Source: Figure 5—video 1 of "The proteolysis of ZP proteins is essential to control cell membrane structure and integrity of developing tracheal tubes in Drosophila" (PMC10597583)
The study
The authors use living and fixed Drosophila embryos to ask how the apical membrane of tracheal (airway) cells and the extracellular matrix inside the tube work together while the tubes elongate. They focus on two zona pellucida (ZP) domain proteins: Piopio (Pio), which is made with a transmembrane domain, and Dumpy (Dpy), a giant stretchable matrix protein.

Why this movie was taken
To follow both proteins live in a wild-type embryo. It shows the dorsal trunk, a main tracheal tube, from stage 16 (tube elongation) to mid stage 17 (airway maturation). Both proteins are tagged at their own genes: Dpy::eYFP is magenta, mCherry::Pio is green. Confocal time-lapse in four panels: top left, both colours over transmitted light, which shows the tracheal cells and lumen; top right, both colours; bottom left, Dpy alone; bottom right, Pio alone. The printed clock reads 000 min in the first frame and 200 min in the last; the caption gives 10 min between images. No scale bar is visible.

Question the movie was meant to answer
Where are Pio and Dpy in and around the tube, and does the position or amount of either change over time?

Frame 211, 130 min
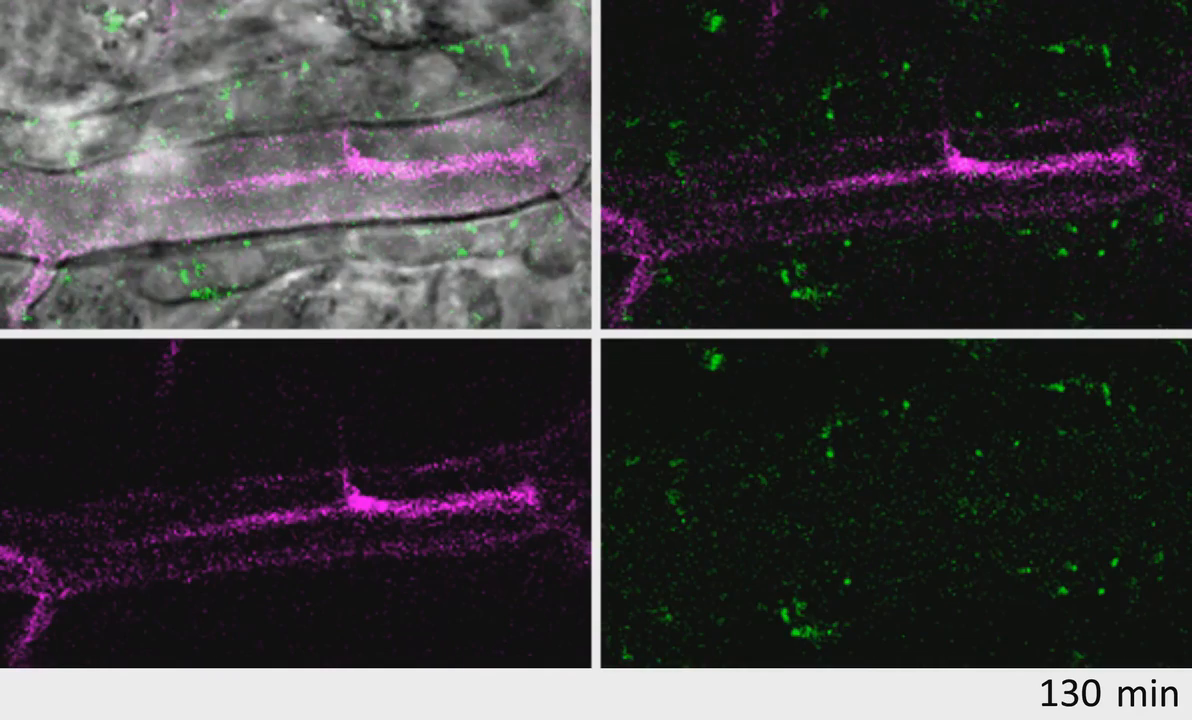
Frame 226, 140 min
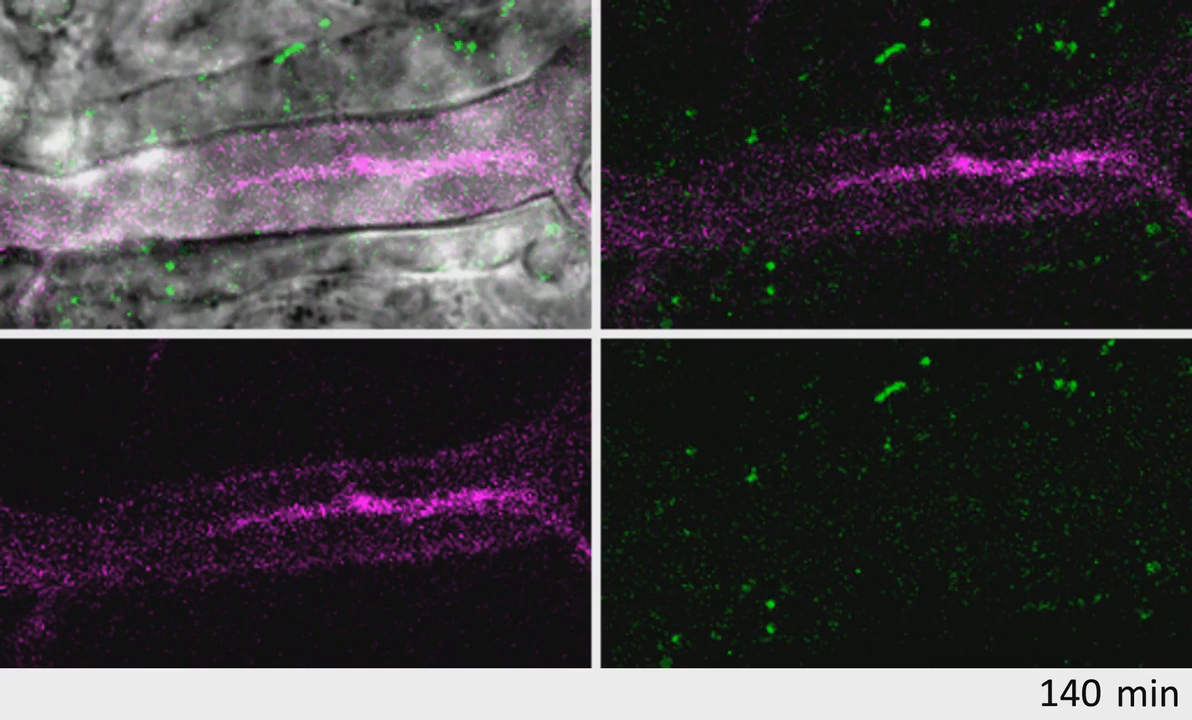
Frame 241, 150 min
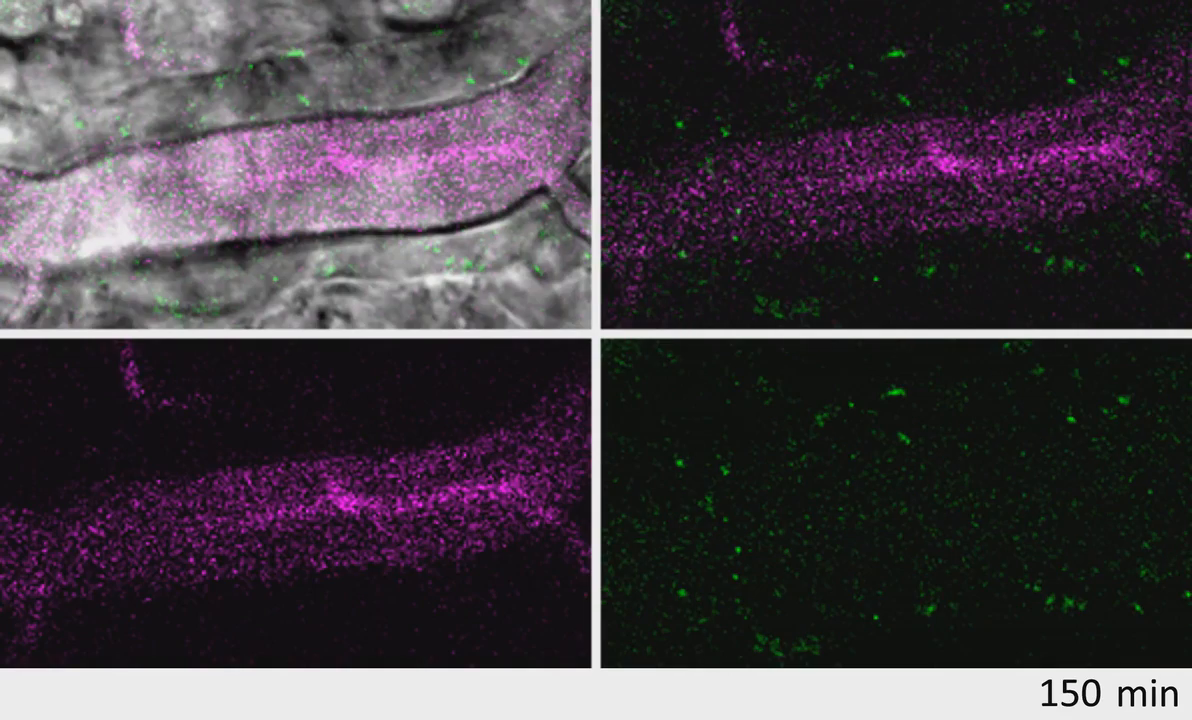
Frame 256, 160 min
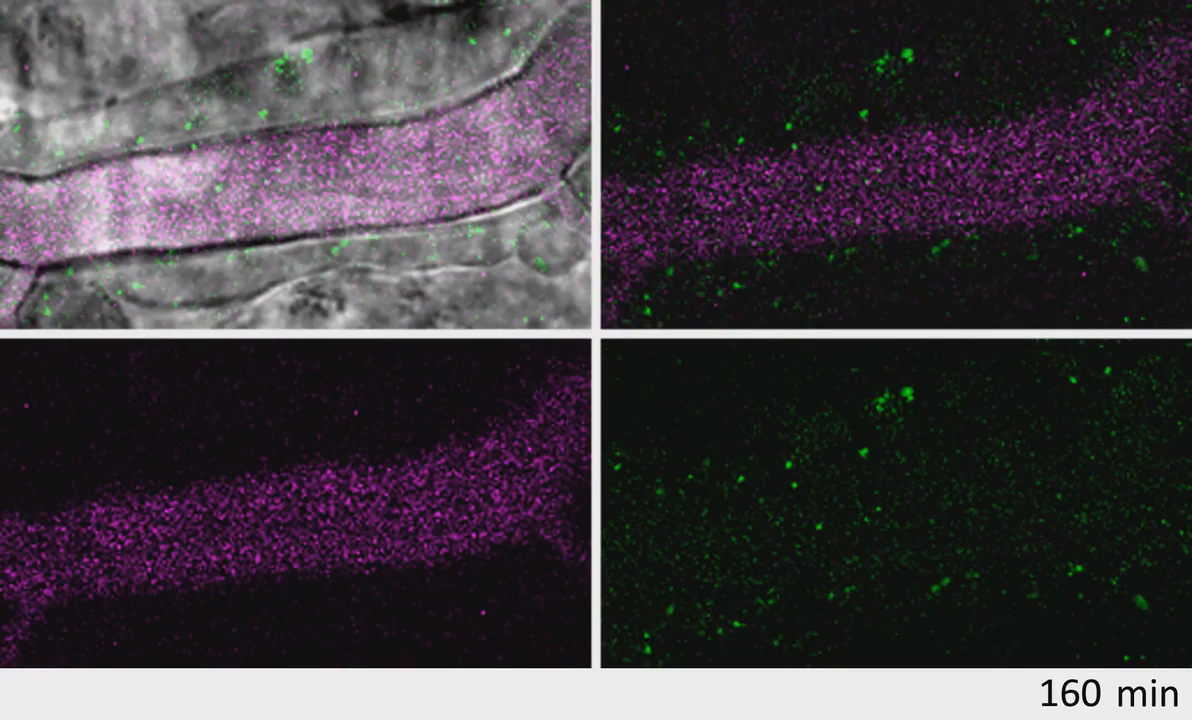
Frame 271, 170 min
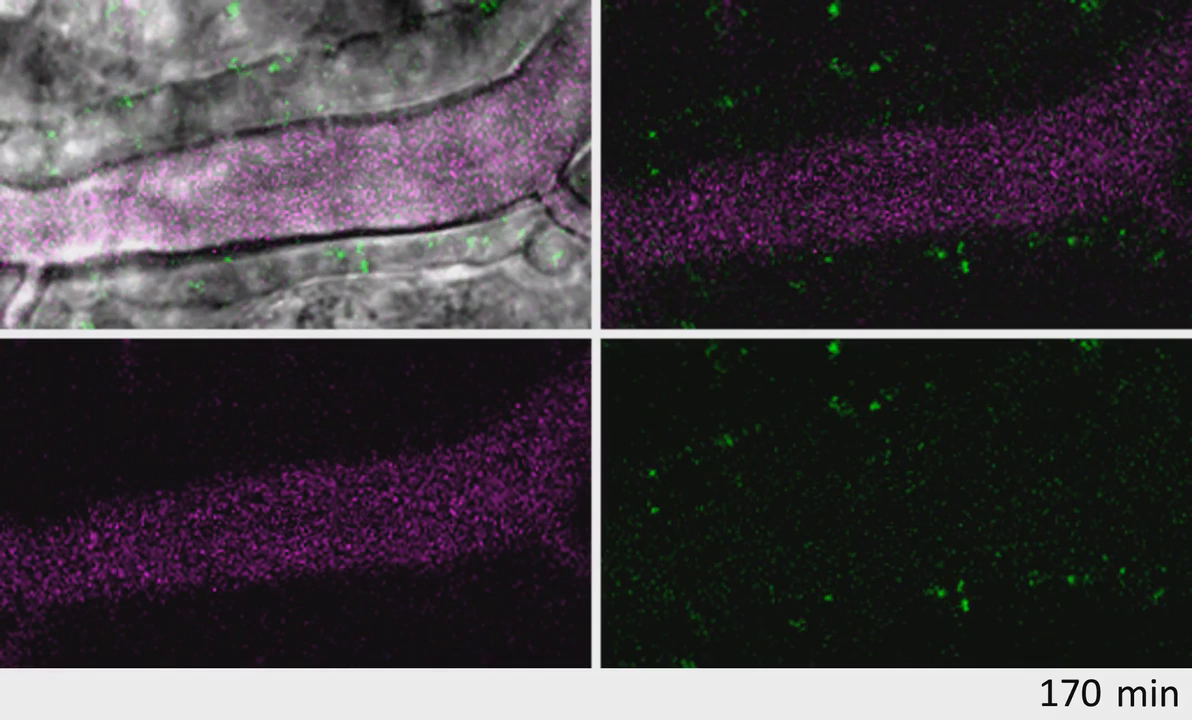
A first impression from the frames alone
The Dpy core is lost unevenly along the trunk: first near the first branch, last at the knot and beyond. Seen: at 140 min haze already fills the stretch near the first branch and the core there is almost lost, while the knot and the core beyond it stay bright. At 150 min that stretch has no core, yet the knot-to-far-branch core is still visible; by 160 min everything is dispersed. The notes record the fading but do not treat it as an ordered process. Inference: release could spread along the tube from an earlier-maturing region (a wave of protease activation or diffusion of a soluble factor), or thick, branch-anchored matrix could simply take longer to dissolve. The core was already thinner near the first branch, so a uniform attack could give the same order.

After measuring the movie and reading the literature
A fly airway's central thread fades unevenly
In the single fly embryo filmed through this stage, the thread of the stretchy protein Dumpy inside the main airway faded first at its thin, free end and later around a knot at a side branch, but three images 10 minutes apart cannot show why, or that a dissolving wave travels along the tube.

The tests that would settle this cannot be run on these files: there is no z-stack of this tube, no faster sampling, no second wild-type embryo that reaches dispersal, and no protease reporter. The evidence is 1 of 1 dispersal event, in three images.

Dumpy forms a central cable in the fly airway during tube growth and is removed before gas filling. The source paper and Drees et al. 2019 report that removal and its need for the protease Notopleural. The question is whether the cable goes everywhere at once.

Here it does not appear to. The stretch towards the first branch falls to 0.71, 0.44 and 0.21 of its earlier level at 130, 140 and 150 min; the cable from the knot to the far branch reads 1.22, 0.99 and 0.58. The ratio of the two is lower in all three images than in any of the 13 before.

Several measurements weaken this. The left stretch alone is clearly out of its earlier range only at 150 min. At 50 min a gradient much like that at 140 min appeared and vanished, and at 110 min it was reversed, probably through focus. A spike-in of a half-strength cable into full haze was recovered less well on the left, giving a ratio of about 0.6-0.7, so haze bias makes up part of the contrast, though not all of the 0.37 seen at 150 min. In favour, left-side focus markers were sharp at 130 min, and the fall did not recover.

The claim that haze comes first near the first branch is wrong: it rises almost everywhere together and is stronger from the knot on. Lumenal Piopio, a weak proxy for Notopleural action, is even along the tube. Neither supports a travelling front; diffusion within 10 min could erase one.

The simplest account is that the left stretch is the thin free end of a cable thickest near a branch, as in both FRAP movies. At 150 min absolute loss is similar in 11 of 17 bins, as this predicts; at 140 min it is larger on the left, which speaks against it, and position outweighs starting thickness in the regression. One tube cannot separate the two.

The one Notopleural mutant time-lapse shows no dispersal, so it neither repeats nor refutes the order. The text and figures examined do not describe it. What remains new beyond Drees et al. is a possible order of loss in one embryo, and their own movie, which I could not view, may already show it. Cause and generality are untested.

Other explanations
1. Focus or tilt, with haze bias in the measure: about 30% as main cause of the gradient. For: earlier reversible swings of L/R (0.64-1.78); at 140 min left branch (116 to 80) and left wall line (16.1 to 6.6) dim, though haze also obscures that line; spike-in shows haze alone under-reads the left. Against: at 130 min left branch (116), wall line (16.1) and transmitted-light edge (12.6) are as sharp as or sharper than in most earlier frames, yet L/R is 0.58; fall over three intervals without recovery; 150 min left values (-0.01, 0.06, -0.20, 0.26, 0.09) are below the spike-in recoveries.
2. A travelling wave of protease activation or a soluble factor from the left: about 12%. For: the 140 min absolute-loss pattern and the weight of position over starting amount. Against: no haze front; lumenal Pio, whose release needs Np, is even left/middle/right (140 min 19.9/20.1/21.5; 150 min 21.8/21.3/20.9). That proxy is weak (rise of 3-6 grey levels) and diffusion may blur it in 10 min.
3. Sliding or recoil of the free end towards the knot: about 5%. For: visible tip moves right between 120 and 140 min. Against: no clear gain of core at the knot (0.94 in the first knot bin at 140 min), though its neighbours read 1.32 and 1.14 within the earlier scatter.
4. Bleaching or display scaling: about 3%. Both act on the whole field; right stayed 0.99 at 140 min and panel background 17-19.5.

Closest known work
Nearest: PMC6331135 (Drees 2019; passages opened). Same: Dpy::YFP core and shell in the dorsal trunk at late stage 16, condensing early stage 17, cleared mid stage 17, Np needed, with a live wild-type movie (S1 Movie). Left as new: only the order along the tube, in one embryo. S1 Movie could not be viewed and may already show it.
PMC10597583 (source, opened): same movie; degradation stated, no order.
PMC6522504 (passages opened): timing of ANF-GFP, Gasp and dextran clearance per embryo; not Dpy, no order along the tube in passages read.
PMC10564452 (passages opened): endocytic clearance of Serp, Verm, Gasp; its 'wave' is read as a burst in time.
PMC4736026 (passages opened): gas filling and muscles; no Dpy order.
Dong 2014 on stretchable Dpy is cited in the source and was not opened.

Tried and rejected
Fixed-path measure with broad bins: same order; its first bin (x 60-120) lies off the cable and stayed at 1.15-1.3 at 140-150 min, so it was dropped. Haze as a marker of where release starts: no left-first front. Lumenal Pio by position: flat and too weak to exclude a wave. Equal fractional loss: does not fit 130-150 min unless focus and haze bias interfere. Equal absolute loss: fits 150 min roughly, fails at 140 min. Side note: section-summed signal in the middle lumen rises from 2760 (120 min) to 5353 (150 min) while the core falls, so visible core in this plane may not supply all the haze; display scaling and out-of-plane Dpy prevent a mass balance.

